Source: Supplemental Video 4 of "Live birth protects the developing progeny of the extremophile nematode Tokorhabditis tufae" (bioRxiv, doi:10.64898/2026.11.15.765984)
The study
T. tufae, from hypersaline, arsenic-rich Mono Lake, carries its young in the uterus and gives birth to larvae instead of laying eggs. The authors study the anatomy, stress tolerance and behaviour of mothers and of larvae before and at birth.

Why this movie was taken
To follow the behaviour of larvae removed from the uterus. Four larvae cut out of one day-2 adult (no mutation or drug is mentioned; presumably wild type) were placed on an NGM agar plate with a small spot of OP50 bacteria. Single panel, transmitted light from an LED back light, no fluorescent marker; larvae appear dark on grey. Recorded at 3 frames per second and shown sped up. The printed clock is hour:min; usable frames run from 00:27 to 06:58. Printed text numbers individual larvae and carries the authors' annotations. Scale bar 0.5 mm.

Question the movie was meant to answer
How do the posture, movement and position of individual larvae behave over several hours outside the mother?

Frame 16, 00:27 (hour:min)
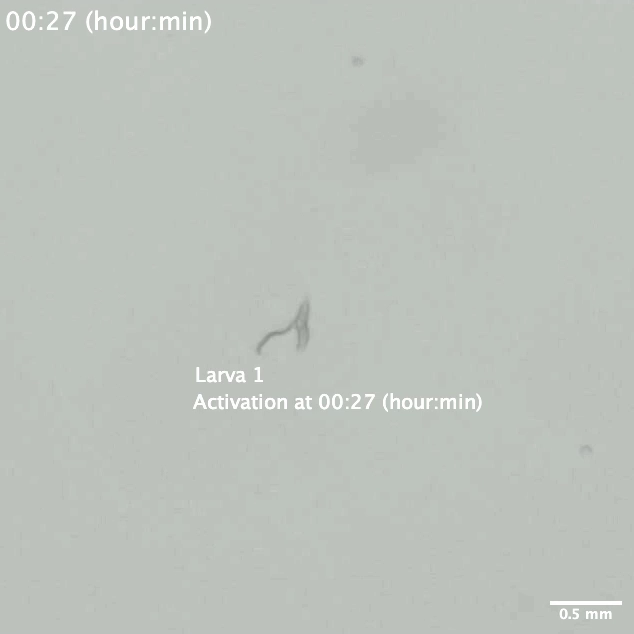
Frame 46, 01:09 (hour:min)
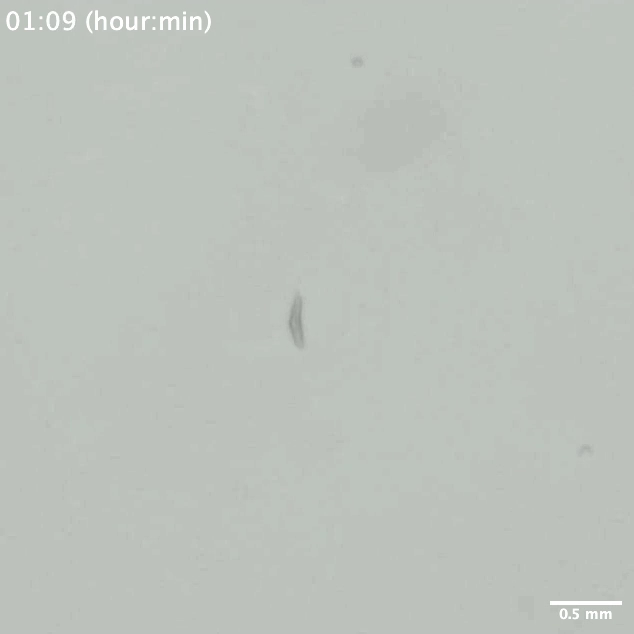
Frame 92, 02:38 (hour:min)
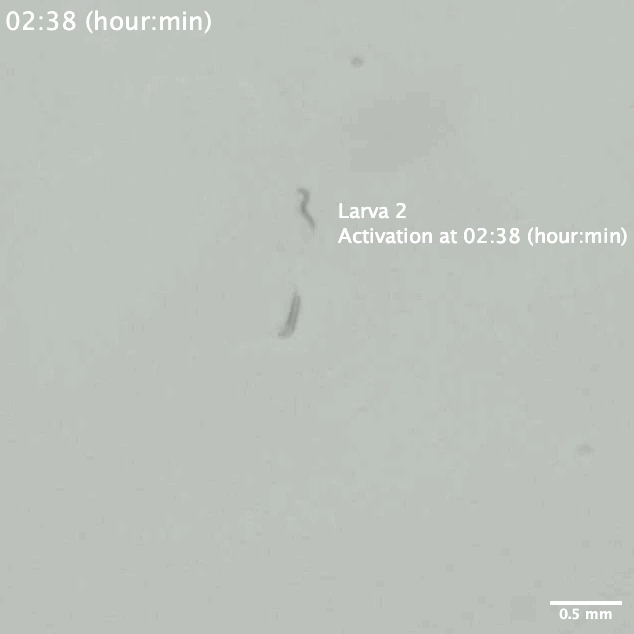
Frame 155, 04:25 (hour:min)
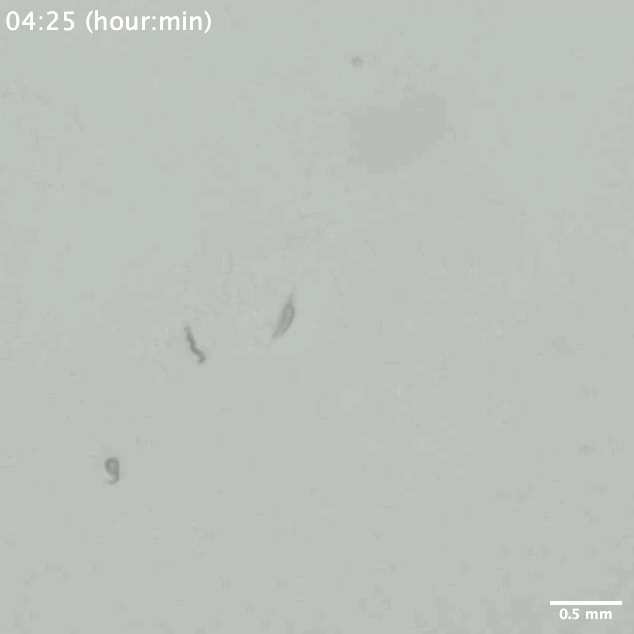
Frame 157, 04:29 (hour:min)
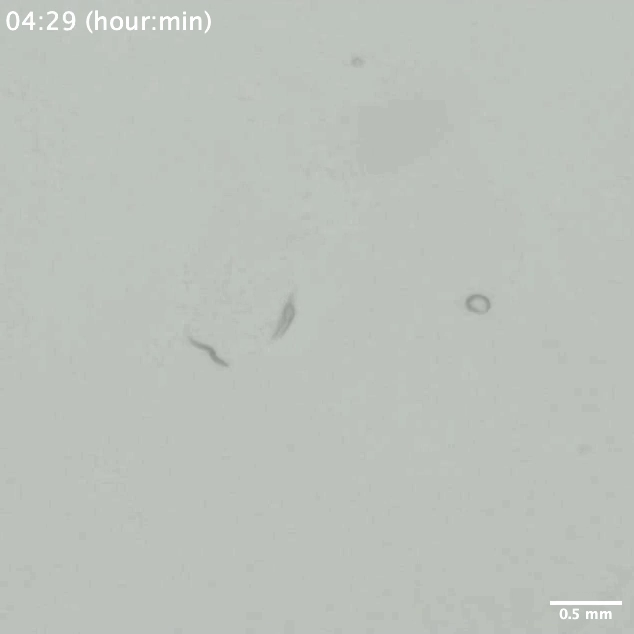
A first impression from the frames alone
Siblings leave immobility strictly one at a time over six hours, each release being abrupt. Seen: four larvae from one uterus, on the same agar, are marked active at 00:27, 02:38, 05:16 and 06:28. The last three go from a held posture to travel within about 2 to 4 minutes, and no two leave together. Inference: an all-or-none release set inside each animal fits better than a gradual gain of strength or a shared plate cue. Candidate timers are fertilisation order in the uterus, end of a moult, random exit from quiescence, or recovery from the osmotic change between uterus and NGM. Lower crowding in the clump after each departure is another possible influence. Four events cannot separate these.

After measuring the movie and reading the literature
Dissected sibling worm larvae wake at different times
Four of four larvae cut from one live-bearing worm began moving at separate times over six and a half hours, as the authors report and plot; their data set also has siblings waking minutes apart, and in this movie one of the four was slow to leave and at least one larva fell still again after having been active.

What cannot be settled comes first. No larva here was staged, housed alone or mapped in the uterus, so the movie shows when larvae wake, not why.

Tokorhabditis tufae larvae lie still and straight in their mother and move only around birth. Four larvae cut from one mother lie in a clump and start moving at 00:27, 02:38, 05:16 and 06:28. All four start separately, the clump shrinks in four steps, and three of four go from near stillness to leaving within about two to six minutes. That core observation is real.

Three details do not fit a once-only, all-or-none release. Larva 1 stirs first and stays sliding against its siblings until about 01:03. The clump flexes at 01:37-01:54, though which larva moved, or whether it was pushed, is unknown. And one free larva, already active earlier, lies in place from about 04:39 to 05:34, straightening, before crawling off.

The main finding is the authors' own. They describe sudden activation 110 minutes apart and plot 49 larvae from eight mothers; row 7 is this movie. Quiescent larvae are mostly L2 or moulting, while all 21 active ones staged were dauers, favouring an end-of-moult timer. The plot also refutes strict turn-taking: 6 of 41 sibling gaps are ten minutes or less, in four of eight broods. This brood's wide spacing is expected in a quarter of draws of four.

I digitised that plot. The chance of waking rises with time over the whole record (Weibull shape 1.45, p about 0.002), but only marginally if later ticks are cut off (p 0.048-0.057), so random exit is disfavoured, not excluded. Shuffling finds neither synchrony nor avoidance, but would often miss coupling affecting a tenth of larvae or fewer.

The authors ascribe the longer interval, compared with births every 37 minutes, to the environment. Scoring four to eight larvae from an age series of 14-16 predicts gaps of 76-87 minutes; 110 was observed (94-127), so thinning explains much but not all. Ten of 49 larvae woke later than that series allows, and two later than the whole 12.5 h from hatching to first birth, so delay outside the mother is needed. This assumes steady births and unbiased survival.

Abrupt switching and moult-linked quiescence are known in C. elegans (PMC3699835). No other movie tests this; three opened show births from whole mothers. The decisive experiment is filming single, separately housed, staged larvae through the moult. Overall: a real observation, already reported, with a small refinement.

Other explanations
1. Constant-rate random exit: about 15%. Disfavoured over the full record (p about 0.002) but only marginally when the tail is cut off (p 0.048-0.057); pooled, read off a figure.
2. Contact or shared cue: about 5% as main cause. Gaps <=10 min: 6 observed versus 3.5 expected, p = 0.10. This test has 95% power if 20% of larvae are triggered by a sibling, but only 61% at 10% and 25% at 5%, so weak coupling is untested in effect. It cannot show avoidance well either: zero close gaps would arise by chance in 1.6%.
3. Capillary trapping: explains larva 1's 36-min stay, but not the near-zero motion of the others for tens of minutes. About 5% as main cause.
4. Recovery from osmotic change or cutting: about 8%; not tested. It could account for the slowing beyond the age-stagger prediction.
5. Relief of crowding: about 2%. Gaps tend to lengthen as fewer remain (Spearman gap versus remaining -0.24, p = 0.09), not shorten.
6. Uterine position: not separable from age here.

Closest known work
Nearest: the source preprint 10.64898/2026.11.15.765984 (opened): same event, same animals, same times. Left as new: only larva 1's slow leaving, the return to stillness, and the statistics on its own plot.
PMC3699835, Nagy 2013 eLife (passages read): C. elegans larvae switch abruptly between active and quiet wakefulness, active epochs 1-100 min, with 2-3 h quiescence at each moult. Same: abrupt state change, moult-linked quiescence, return to stillness; so the relapse seen here is a known kind. Differs: not viviparous, not dauer, L4 to adult.
PMC10325857 and PMC8363662 (passages read): T. tufae embryos and species description; no timed activation of dissected larvae in what I read.
PMC4099128 and PMC4177371: titles/abstract openings only, posture in moult sleep and movement around a pre-hatching moult; leads, not tests.

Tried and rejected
Strict turn-taking: rejected, 6 of 41 gaps <=10 min. Excess synchrony: not significant, with little power below 10% coupling. Thinning as the whole account of the 110-min interval: rejected, predicted 76-87 versus 110 min. Uniform latencies over 9.8 h: p = 0.03; over 14.5 h: p = 0.008. Rising hazard independent of the tail: only marginal. Motion as codec noise: rejected, empty ROI reads 0. Clump-ROI motion at 04:49-04:59 coincides with posture steps of the neighbouring free larva, so it is not used. Wide spacing in this brood as special: P(minimum gap >=73 min) = 0.25.

